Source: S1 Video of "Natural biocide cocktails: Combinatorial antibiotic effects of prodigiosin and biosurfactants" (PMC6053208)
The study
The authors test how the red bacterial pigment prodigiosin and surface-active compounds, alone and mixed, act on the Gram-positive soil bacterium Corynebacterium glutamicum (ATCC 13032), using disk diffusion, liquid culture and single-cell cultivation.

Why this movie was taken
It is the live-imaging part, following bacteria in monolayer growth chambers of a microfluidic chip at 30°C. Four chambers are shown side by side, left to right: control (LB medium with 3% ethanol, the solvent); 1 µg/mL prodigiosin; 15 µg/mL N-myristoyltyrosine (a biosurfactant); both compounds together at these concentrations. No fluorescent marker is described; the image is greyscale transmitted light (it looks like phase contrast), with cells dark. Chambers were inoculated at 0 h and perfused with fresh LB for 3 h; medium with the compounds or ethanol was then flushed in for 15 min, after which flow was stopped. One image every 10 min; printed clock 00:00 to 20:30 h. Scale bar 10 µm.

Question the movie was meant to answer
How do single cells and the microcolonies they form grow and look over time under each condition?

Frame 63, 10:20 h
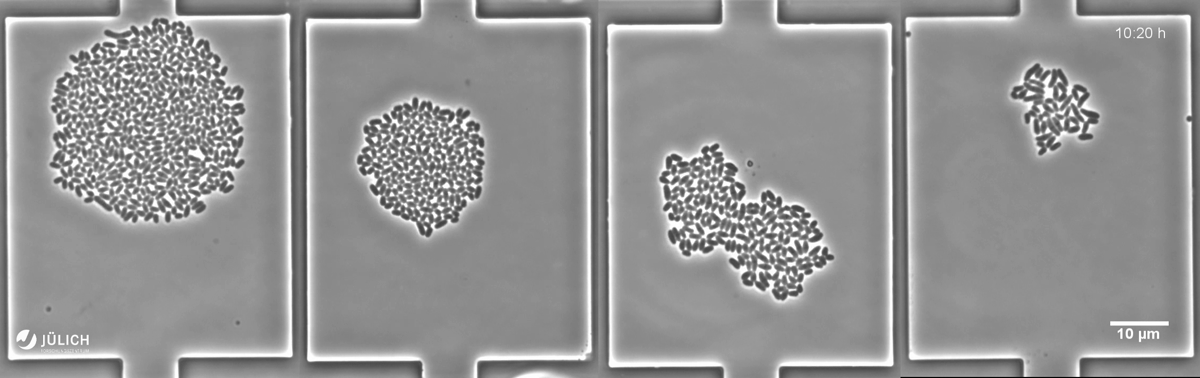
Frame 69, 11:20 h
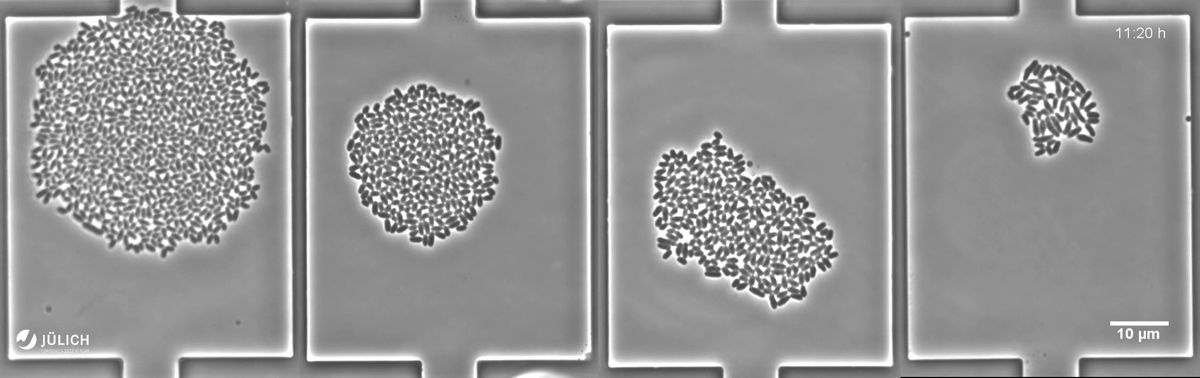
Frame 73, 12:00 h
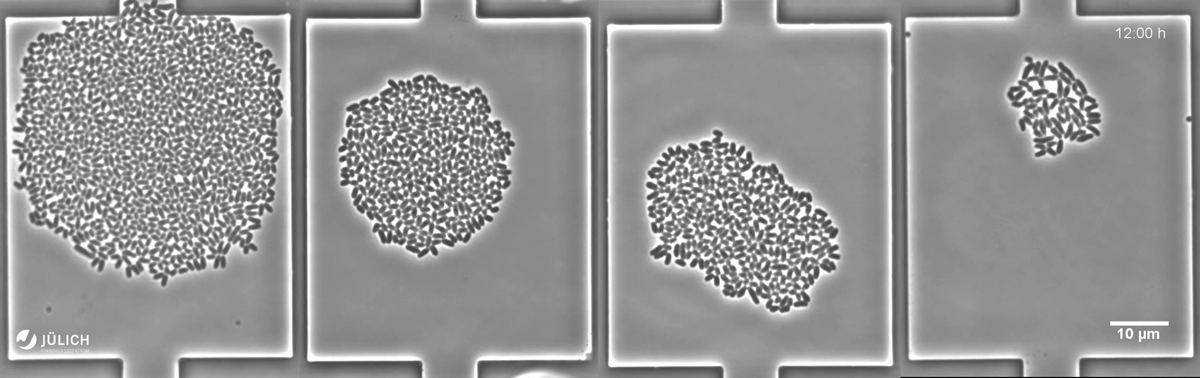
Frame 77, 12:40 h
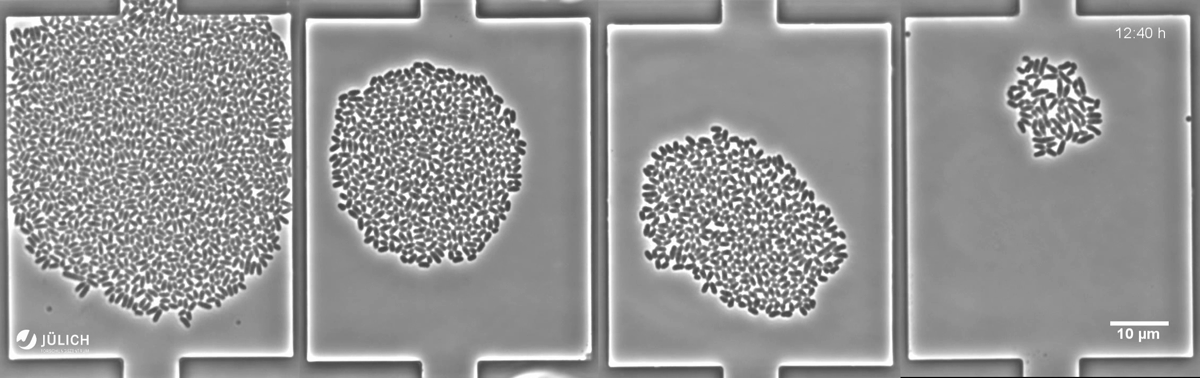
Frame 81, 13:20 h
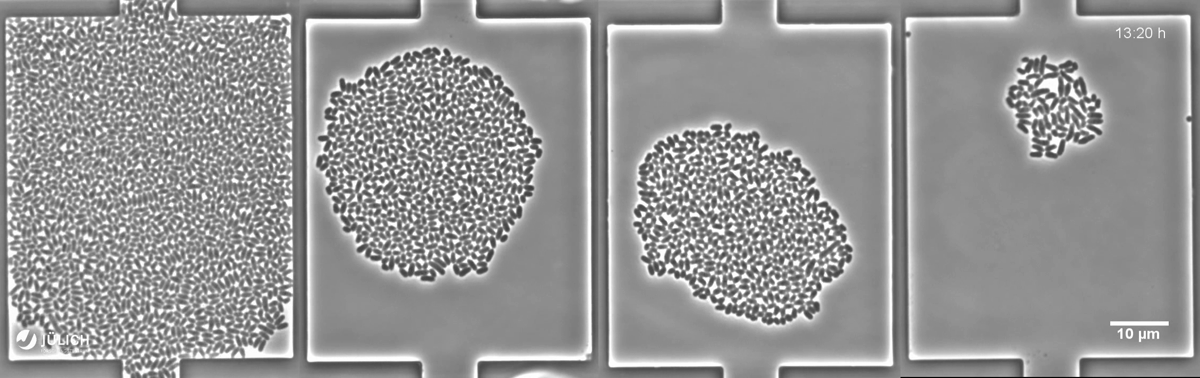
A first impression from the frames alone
Late arrest in which division outlasts biomass growth, leaving small, dark, intact-looking cells. Seen: after a single exposure near 03:00 h the colony keeps the control's pace until about 05:00 h, recovers from the shared pause, slows by 10:20 h, and stops gaining dark area near 14:00 h. Cells keep splitting into shorter daughters, from about 50 at 11:20 h to roughly 85-100 at the end, with open floor on all sides. Established: many bacteria divide reductively when growth slows because committed rounds of division finish. Inference: the mixture limits energy or wall precursors gradually while Z-ring and septum function survive. That argues against fast pore formation or detergent-like lysis. A membrane poison that takes many hours and several divisions to act is unexpected for a 15 min pulse.

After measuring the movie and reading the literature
Poisoned bacteria split briefly after growth stops
In the one chamber shown with both compounds, the colony grew for about 11 hours after dosing and then stopped; a few cells still split in the next two hours, and then, in about 17 of 99 cells, a pale phase was followed by darkening, so the small dark cells at the end are not simply intact cells made smaller by division.

What cannot be settled comes first: there is one colony, no viability dye, no washout and no valid negative control for the paling, so cause and mechanism are untested.

Corynebacterium glutamicum loaded with prodigiosin plus N-myristoyltyrosine near 3 h does not die at once. Dark area multiplied 2.8-fold between 02:40 and 05:20 (control 2.4-fold), paused with the other chambers, then resumed. Outlined cell area peaked near 14:00 at about 112 um2 and fell to 104 um2; a stricter threshold stayed flat. This late arrest is the paper's own result: Fig 4A shows the colony, Fig 4B plots three plateaus among five colonies, and the text gives arrest in about 55% of chambers.

Division outlasts growth briefly. Between 11:20 and 14:00 area rose 1.29-fold and cell number about 1.4-fold. After 14:00 the count rises 15-20%, but only about four separations are clear, between 14:20 and 16:00; some of the later rise comes from better contrast. Cells also shrink in the other chambers as colonies crowd. Corynebacteria snap apart after the septum is built, so these late separations do not show a working division ring.

The reader's mechanistic argument is weak. The 15 min was the loading step; flow then stopped and the compounds stayed. And not every cell stays intact-looking: of 99 final cells I checked the 44 with late darkening, and about 17 show a pale or half-pale phase followed by darkening in place. Four or five are measured cleanly; one sat near -14 grey for nine frames and jumped to -64. The remaining 82 or so show no clear pale phase, and widths do not consistently fall, so general death or narrowing is not shown. The authors already noted brighter grey cells, shrinkage and bursting, and the same laboratory calls pale, dye-negative cells lysed (PMC5007472).

Specificity to the mixture is open. A tracked detector fired almost everywhere in moving colonies. A motion-free one gave few hits in loosely packed chambers but many in the late NMT chamber; these look like blurred cell contacts, not pale cells.

Verdict: arrest confirmed and already reported; post-arrest division real but short; intactness and the anti-lysis inference unsupported. Dividing while shrinking under antibiotic is known in E. coli (PMC11633386). What is left as new is the order pale then dark in about 17 of 99 cells. Next test: propidium iodide with a retention dye in arrested chambers, then fresh medium.

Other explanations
1) Reductive division by living, intact cells for most of the colony (the reader's view), about 0.25. For: real snapping at 14:20-16:00; count outpaces area; no clear paling in about 82 of 99. Against: area falls, some cells pale, few clear late separations. Late snapping does not show a working Z-ring, since it follows septum building (established knowledge).
2) Ordinary stationary phase or exhaustion after flow stop, about 0.15. For: cells shrink elsewhere too: control 0.93 to 0.56 um2 (06:10-09:10), NMT 1.11 to 0.64 um2 (07:20-14:00), though crowding biases this. Against: two of five plotted combination colonies pass 800 um2 while three stop near 140-270 um2; the single-compound chambers were still growing at 14:00.
3) Optical or segmentation artefact for the late count and paling, about 0.1. For: count rises with contrast; crowded cells look paler; cells may tilt. Against: sharp, non-synchronous changes beside unchanged neighbours.
4) Fast lysis at dosing: excluded as the sole event by about 11 h of growth. Late lysis is not excluded.

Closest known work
Nearest: PMC6053208 (source, opened): same colony, arrest, shrinkage, pale cells. PMC5007472 (opened, passages): C. glutamicum in microfluidic chambers with PI and calcein under antibiotics; dead, tolerant, half-dead 'segmented' and lysed cells, the last pale in phase contrast. Left as new after both: only the order pale then dark again, and the brief tail of separations after area stops.
PMC11633386 (opened, passages): ciprofloxacin-resistant E. coli stop elongating, keep dividing and shrink; same decoupling, other species and drug, and they regain size afterwards.
PMC4729933 (opened, passages): prodigiosin lyses growing B. subtilis within 2 h via autolysins, only halts stationary cells.
PMC8689514 (opened, passages): yeast shrink on death with PI entry.
PMC8517191 (opened, passages): C. glutamicum recovery after pH pulses. PMC8594916 (opened, passages): C. glutamicum growth and V-snapping.
PMC5017725 (abstract only): prodigiosin-treated E. coli elongate and cannot divide.

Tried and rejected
Tracked step detector in other chambers: fired on 207-230 of 231 NMT and 192 of 193 control positions, because cells move; no valid control. Motion-free flat-pale-patch detector: combination 1-5 patches per about 175 um2 (frames 85-124); others at loose packing, control 0-1 (145-489 um2), prodigiosin 0-3 (83-470 um2), NMT 0-1 (118-948 um2); but NMT then gives 3 at frame 94 and 33-50 per 1542-1855 um2 at frames 104-124, about the combination's density. Strips of the 14 largest NMT patches at frame 109 look like blurred contacts between packed cells, with no clear pale cell darkening, and control frames 57-65 show none by eye. So late crowded chambers cannot be scored. Also rejected: strict dark area as biomass; single-setting counts; centroid widths as proof of narrowing; automated totals (20 pale, 39 darkening) as cell counts; pale scores before frame 90.

